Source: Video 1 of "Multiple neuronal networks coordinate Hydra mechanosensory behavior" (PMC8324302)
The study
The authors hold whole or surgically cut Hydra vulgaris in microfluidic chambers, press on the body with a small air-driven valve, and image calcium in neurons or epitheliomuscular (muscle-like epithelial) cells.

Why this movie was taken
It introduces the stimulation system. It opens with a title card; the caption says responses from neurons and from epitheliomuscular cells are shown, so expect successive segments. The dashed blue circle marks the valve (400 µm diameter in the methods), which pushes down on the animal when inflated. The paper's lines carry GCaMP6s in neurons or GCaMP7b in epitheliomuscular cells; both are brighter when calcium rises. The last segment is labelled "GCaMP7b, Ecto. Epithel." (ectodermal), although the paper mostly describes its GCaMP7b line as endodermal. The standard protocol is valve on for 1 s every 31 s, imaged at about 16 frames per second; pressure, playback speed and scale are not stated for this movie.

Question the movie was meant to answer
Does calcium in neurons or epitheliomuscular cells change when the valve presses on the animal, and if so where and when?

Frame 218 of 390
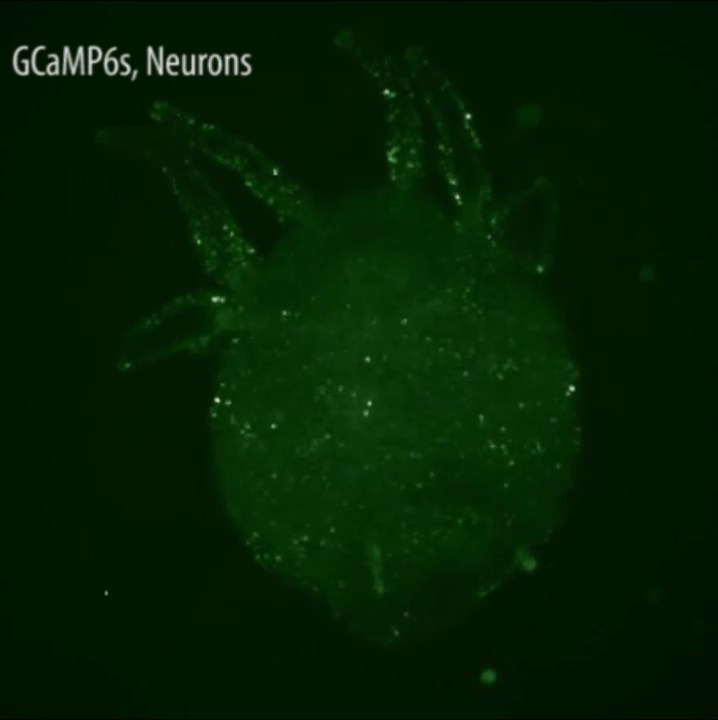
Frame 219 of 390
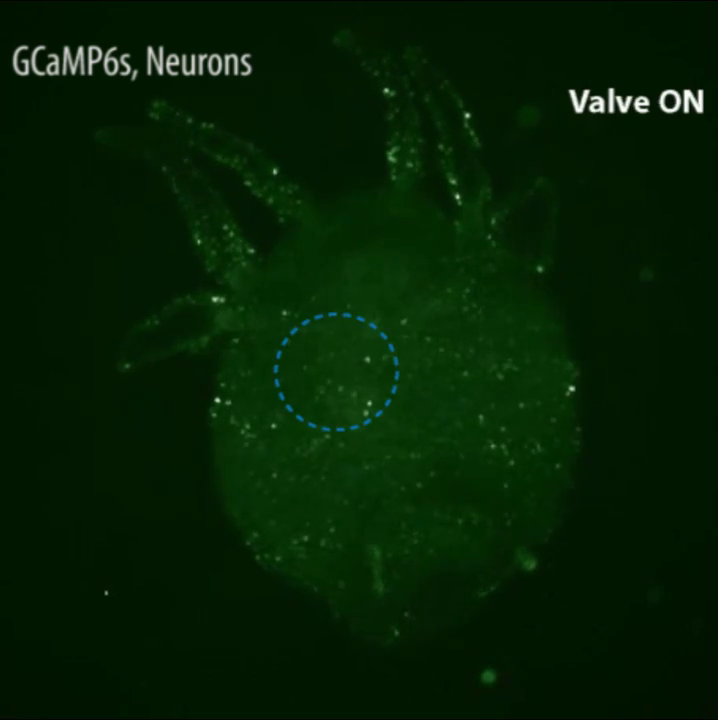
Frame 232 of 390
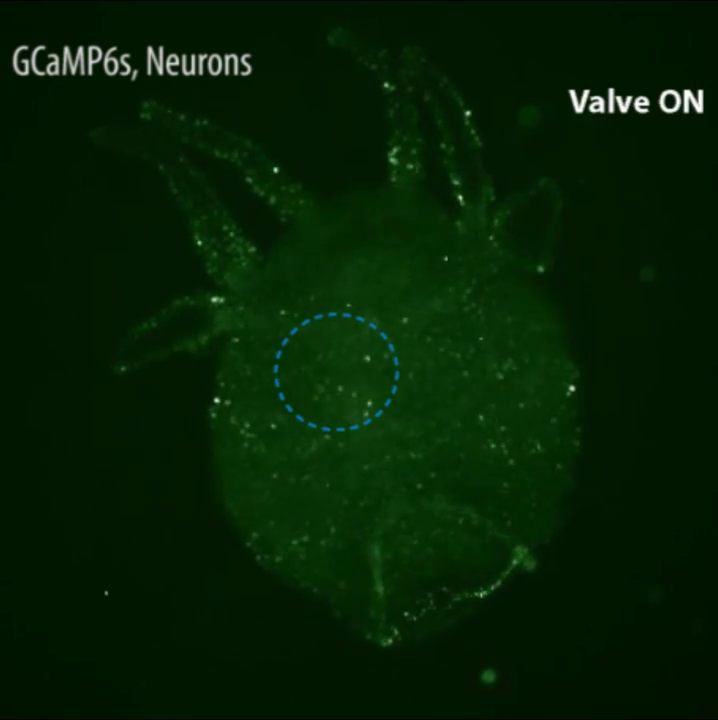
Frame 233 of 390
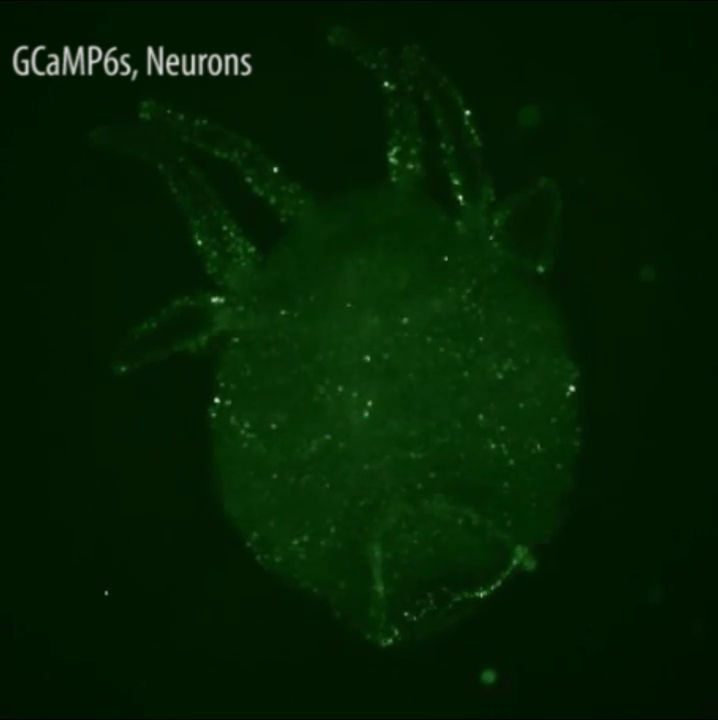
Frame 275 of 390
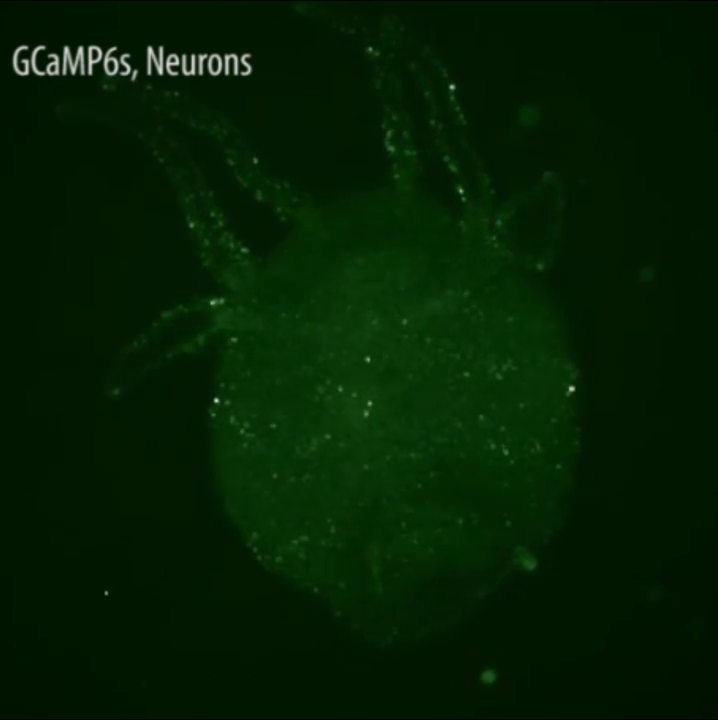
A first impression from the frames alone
Touch on the upper column is followed by a flash confined to the foot end, skipping most neurons in between. Seen in the frames: the tissue is squeezed at 220, and the foot group goes from dim at 221 to lit at 222 with no resolvable order. The pressed patch and most column neurons show no flash. Established: peduncle neurons are linked to contraction pacing and coupled by gap junctions, and contraction-burst neurons also occur along the column. Inference: excitation travels through fibres, dim neurons or epithelium that this view does not show, and ignites a strongly coupled aboral group without visibly lighting other column neurons or shortening the animal. The same group was fading before touch, so touch may borrow the spontaneous pacemaker. With one press, coincidence remains possible.

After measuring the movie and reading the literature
Touching Hydra's body lights its foot nerve ring
In one filmed press on the upper body of one Hydra, neurons at the foot flashed almost together within a few frames while the neurons in between showed no more flashing than usual, a foot response that the source paper itself reports and uses as its standard readout.

The test that would settle cause, many presses against matched no-press times, cannot be run here: this movie holds one neuronal press, and the 100x movies are sampled too coarsely. What follows describes one press in one animal.

When the valve squeezes the upper column, the foot's nerve ring lights up. The patch dims at frames 219-220; foot neurons, fading until 221, brighten together. Of 17 strong responders 13 reach half-rise at frame 222. The flash remains after the valve lifts at 227 with tissue back in register, so it is not squeezing or focus. No foot spot rises comparably in eight windows without a press.

Between valve and foot, 168 of 170 tracked spots show no comparable flash. Two do, and I first counted them as joining the response. The sham test went against that: such rises occur in 0-7 of 170 spots without a press. Two cautions remain about calling the column silent. Column spots dim while pressed, so brief responses could be hidden, and diffuse glow across the body rises slightly afterwards. 'Confined to the foot' holds for bright spots at this sensitivity, no further.

The most likely account is an evoked pulse in coupled peduncle neurons, about 75%. A coincidental spontaneous pulse is the main rival. The paper's rates imply 14-18% coincidence at 20-25 psi but nearly half at 10-15 psi, and the pressure is not stated. The foot was already fading, in a pattern partly matching the flash (r=0.58); reuse of the spontaneous circuit is inference. Coupling and the route across the column are untested. Epithelium remains possible, since nerve-free Hydra contract when pinched.

Foot-dominated flashing recurs in 3 of 3 suitable movies, including one without presses. In Video 3 the share of foot-lit frames did not rise with stimulation (0.23 to 0.20), a weak but contrary result.

The source paper already reports this: a few hypostome and column neurons plus striking peduncle co-activation, used to define its response. It plots press-aligned rasters, individual peduncle neurons, GFP controls, latency, resected animals and contraction-burst cells outside the foot. Noro and colleagues describe foot neurons firing with the body mostly silent at burst onset (PMC8144215). All that is left is a spot count for one press.

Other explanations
1) Spontaneous foot pulse coinciding with the press. For: foot was fading from a probable earlier pulse; Video 2 foot flashes without presses. Against: short delay, no other foot rise in the clip, the paper's 119-trial statistics. About 22%.
2) Squeeze, focus or display artefact. For: tissue moves up to 3-5 px and dims during the press. Against: flash outlasts release; GFP animals show no such peduncle rise. About 3%.
3) Relay through epithelium (a route, compatible with an evoked pulse). For: in the epithelial segment, another animal, whole-body signal rises about 3 frames after press onset; nerve-free Hydra contract when pinched and heptanol blocks it. Against: nothing decisive; the paper finds no difference between neural and muscle response times. Not separable here.
4) Column neurons fired but were hidden or dim. For: dimming during the press and the diffuse post-press glow of about 0.7-2.0 levels. Against: 168/170 tracked spots show no comparable flash after release. Open for weak or brief responses.

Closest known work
PMC8324302 (source, read): the same foot co-activation after touch, over many presses. Only a one-press spot count is left over.
PMC8144215 (Noro 2021, opened) is the nearest other paper: at the first spike of contraction bursts all tested foot (ec5) neurons fire together while body-circuit neurons are 'mostly silent, except for only a few neurons'. Same spatial pattern; differs in that the bursts are not described as press-evoked in the passages read, and subset-specific GCaMP lines were used.
PMC3882753 (opened by passage): innexin-2 gap junctions in peduncle neurons; antibody reduces spontaneous but not pinch-evoked contraction. Possible mechanism for synchrony; no calcium imaging in those passages.
PMC7452734: seen in search only, not opened.
Left as new: nothing beyond a count of 168/170 spots without a comparable flash in one press.

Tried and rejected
Withdrawn: the claim that two oral/column cells joined the response; sham windows give 0-7 of 170 such rises without a press. Rejected: comparison during the press, because tissue shifts and dims. Foot-body correlations of 0.29-0.55 in Videos 2 and 3 speak for shared changes but fixed ROIs, movement and bleaching make them uninterpretable. The fraction of foot-lit frames did not rise with stimulation in Video 3 (0.23 before, 0.20 during, 0.08 after), which does not support press-locking; 13 s sampling and bleaching make it a weak test. Video 18 trace digitisation found only 2 stimulus marks and was discarded. First script failed on an import.

